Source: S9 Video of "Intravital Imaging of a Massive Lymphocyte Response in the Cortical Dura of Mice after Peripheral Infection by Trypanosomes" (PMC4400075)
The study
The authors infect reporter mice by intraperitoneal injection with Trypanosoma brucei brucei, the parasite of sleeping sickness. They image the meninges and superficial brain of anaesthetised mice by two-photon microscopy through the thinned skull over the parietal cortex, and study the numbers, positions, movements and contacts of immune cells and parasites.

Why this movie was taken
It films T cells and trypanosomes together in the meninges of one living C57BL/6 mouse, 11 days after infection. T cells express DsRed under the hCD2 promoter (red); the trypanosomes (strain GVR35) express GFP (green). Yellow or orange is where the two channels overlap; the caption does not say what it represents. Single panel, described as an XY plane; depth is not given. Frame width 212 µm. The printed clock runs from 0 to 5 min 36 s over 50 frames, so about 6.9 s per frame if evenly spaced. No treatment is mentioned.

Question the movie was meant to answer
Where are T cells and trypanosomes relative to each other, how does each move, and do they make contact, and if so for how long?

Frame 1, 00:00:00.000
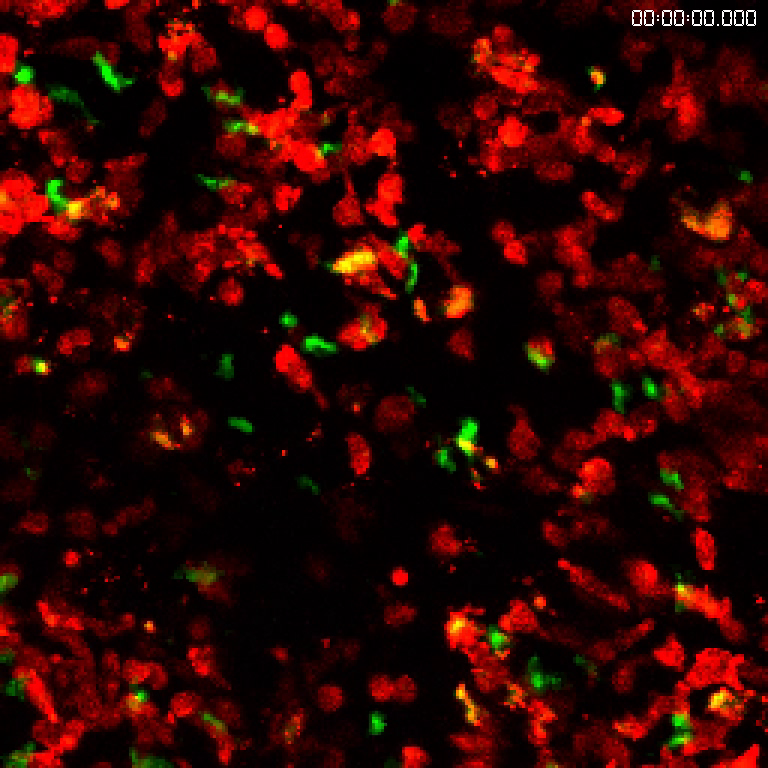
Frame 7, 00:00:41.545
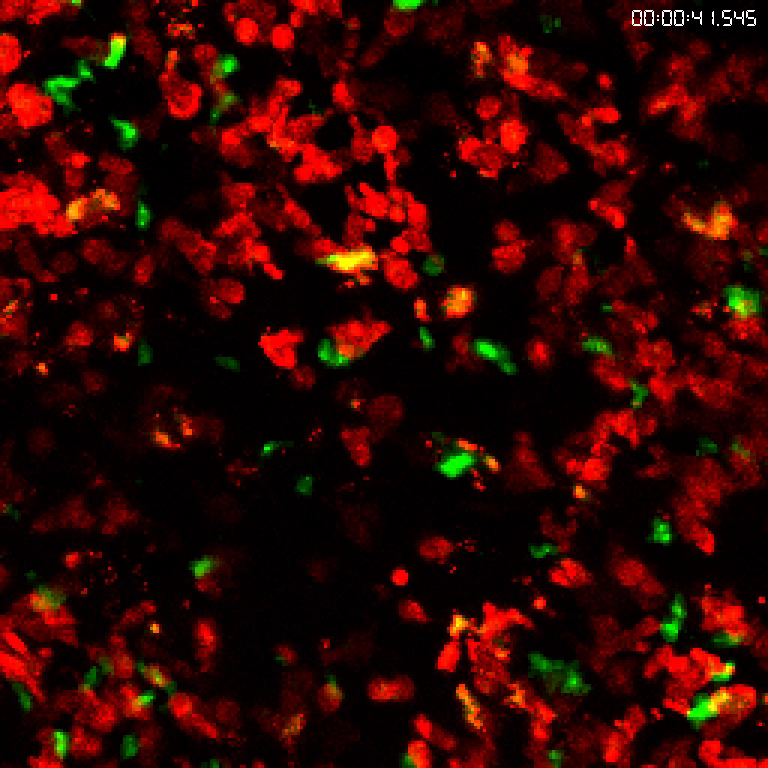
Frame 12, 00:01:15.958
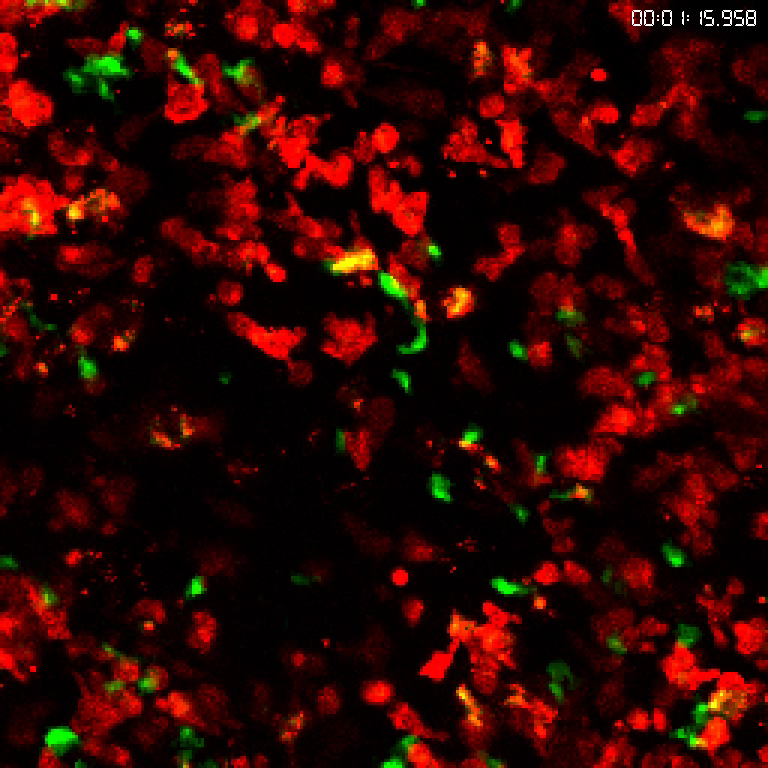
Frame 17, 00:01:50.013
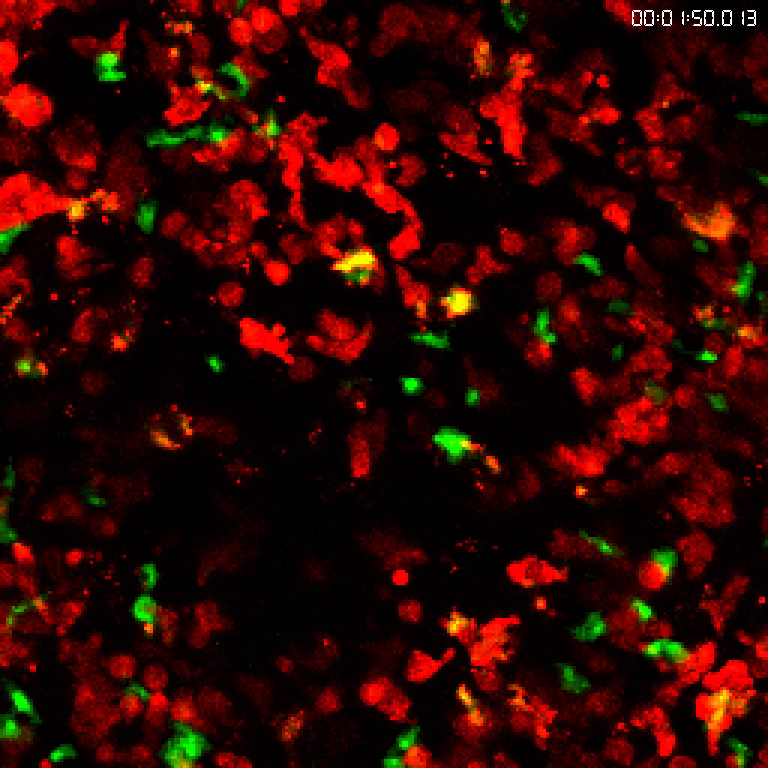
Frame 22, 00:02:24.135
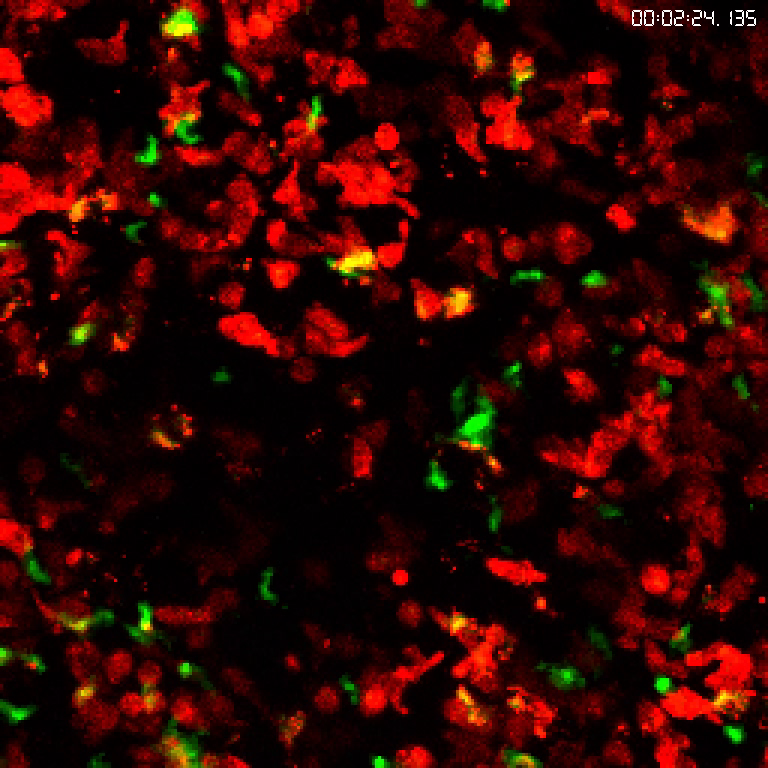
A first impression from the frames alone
A GFP-only fringe keeps writhing on the same margin of one immobile double-signal body. In frames: this body keeps its place for the whole movie. A fringe of GFP without DsRed recurs on its lower or lower-left margin in many frames, including 5, 7, 15-17, 19-23, 29-30 and 40-41. The fringe becomes a thin process pointing left in frames 44-45, and by frame 50 a broad double-signal crescent lies along the lower side. Passing swimmers would not be expected to choose one margin so often. Inference: a parasite may be tethered or partly engulfed and still beating, or this margin may adjoin a pocket that is refilled. No marker identifies the body as a phagocyte. The late crescent could be uptake or a parasite lying over the body in a single plane.

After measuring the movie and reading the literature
A parasite flickers beside one unmoving meningeal body
Beside one stationary red-and-green body in the mouse meninges, green parasite signal sits on the same side in 44 of 50 frames and flicks between two positions, as if one sleeping-sickness parasite were trapped or held there, but this was seen at one body of 13, and places where parasites linger are common in the film.

African trypanosomes swim constantly, so at 6.9 s per frame a free one should appear beside a given object only now and then. Beside one immobile red-and-green body, one of 13 measured, this is not so. GFP without DsRed lies on its left or lower edge in 44 of 50 frames; the same template at 1,239 nearby sites never exceeds 31. With a 1.2 um rim removed it is still 42 of 50, and the fringe can vanish while the body stays nearly as bright, so it is not halo. It is as bright as swimming parasites. The first reader's observation stands.

What this movie cannot test comes first. Sampling is slower than the movement, there is one plane, and no marker names the body. Attachment, engulfment and parasite identity therefore remain inference. The one general claim that could be tested failed: 13 double-signal bodies together carry no more fringe than randomly shifted masks (163 versus 154, p=0.40), and the best body is not exceptional (p=0.20).

The fringe alternates. Left and lower edges are filled together in 4 frames against 10.5 expected, r=-0.55, and none of 802 other sites is as exclusive with that template. One parasite switching position would do this; independent visitors would not. But the sectors were chosen after looking, and if each site may choose its dividing line a broad lingering site at the right edge does as well. I put one main resident at 0.6.

Held, or merely confined? The green hugs the body, falling about eightfold by 3 um, and the visible part is smaller than a whole swimmer, which suits a tether. Yet it is missing in five frames, and other parasites come near. Six sites show more residence, five of them away from any such body, and S4 parasites beat in place with no body in view. Crowding by T cells explains only part of the one-sidedness, since the red-rich lower right also shows fringe in 27 of 50 frames. I favour a narrow pocket. Engulfment is unsupported: core green does not follow the fringe, and the last crescent follows a swimmer arriving in frame 49.

The paper already reports parasites restricted to small localities (Fig 10) and only fleeting T cell contact, citing this movie. Anchoring to host cells is published for a fish trypanosome, and firm attachment of T. brucei to cultured microglia. What remains is a single new example of a known kind, with its cause open.

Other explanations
1) Tethered live parasite (about 0.20; partial engulfment about 0.05). For: flush, fan-like reach, less than a whole swimmer visible. Against: fringe absent in 14, 37, 38; core green does not follow it (r=0.02, limited by saturation); beating in place without a body in S4.
2) Successive visitors to a refilled pocket (about 0.35). For: 6.9 s sampling cannot give identity; green objects arrive in 13, 40, 49; fringe vanishes in 5 frames; weak result in a check. Against: left and lower filled together in only 4 frames versus 10.5 expected.
3) Halo, misregistration or moving edge of the body's own green (about 0.05). Against: survives rim removal (42/50), disappears while the core is nearly as bright (150 versus 157), swimmer brightness.
4) Chance proximity of a lingering site to a double-signal body: not excluded and compatible with 1 or 2's geometry; body-set test p=0.40, best-body p=0.20.
5) Red crowding or masking of the upper side: contributes to the choice of margin (red fraction 0.64-0.72 above versus 0.10-0.39 left and lower left), but the lower-right sector, 0.75 red, still shows fringe in 27/50 frames, so it is not the whole explanation.

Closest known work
Nearest opened: PMC6759355 (passages): Trypanosoma carassii anchors by its posterior end to red cells and leukocytes in carp blood and to zebrafish vein wall, flagellum free. Same geometry as a tether; different species and host, resolved at high speed. PMC4400075 (passages): same movie; residence in restricted localities, but no fringe on one body. PMC5595162 (passages): trypanosomes in the dura 'move mainly within volumes about 50 µm across'; broader confinement, no body. PMC6177420 (passages): motility-defective T. brucei firmly attached to mouse microglia in vitro by 2 h, apparent uptake by 16 h; culture, fixed images, mutant. PMC3749981, PMC3432051: search hits only, not opened. Left as new: one described example of minutes-long residence flush with one double-signal dural body, cause unknown.

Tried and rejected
Edge halo: rejected by rim exclusion and by fringe-free frames with a nearly equally bright core. Core green exchanging with the fringe: none, r=0.02, limited by saturation. General attraction of parasites to double-signal bodies: not found, p=0.40 and 0.20. Unique alternation: holds for the fixed template (0/802), fails with free choice of split. Drift and repeated frames: excluded. Searches for T. brucei held on meningeal phagocytes in vivo gave no match among the hits.

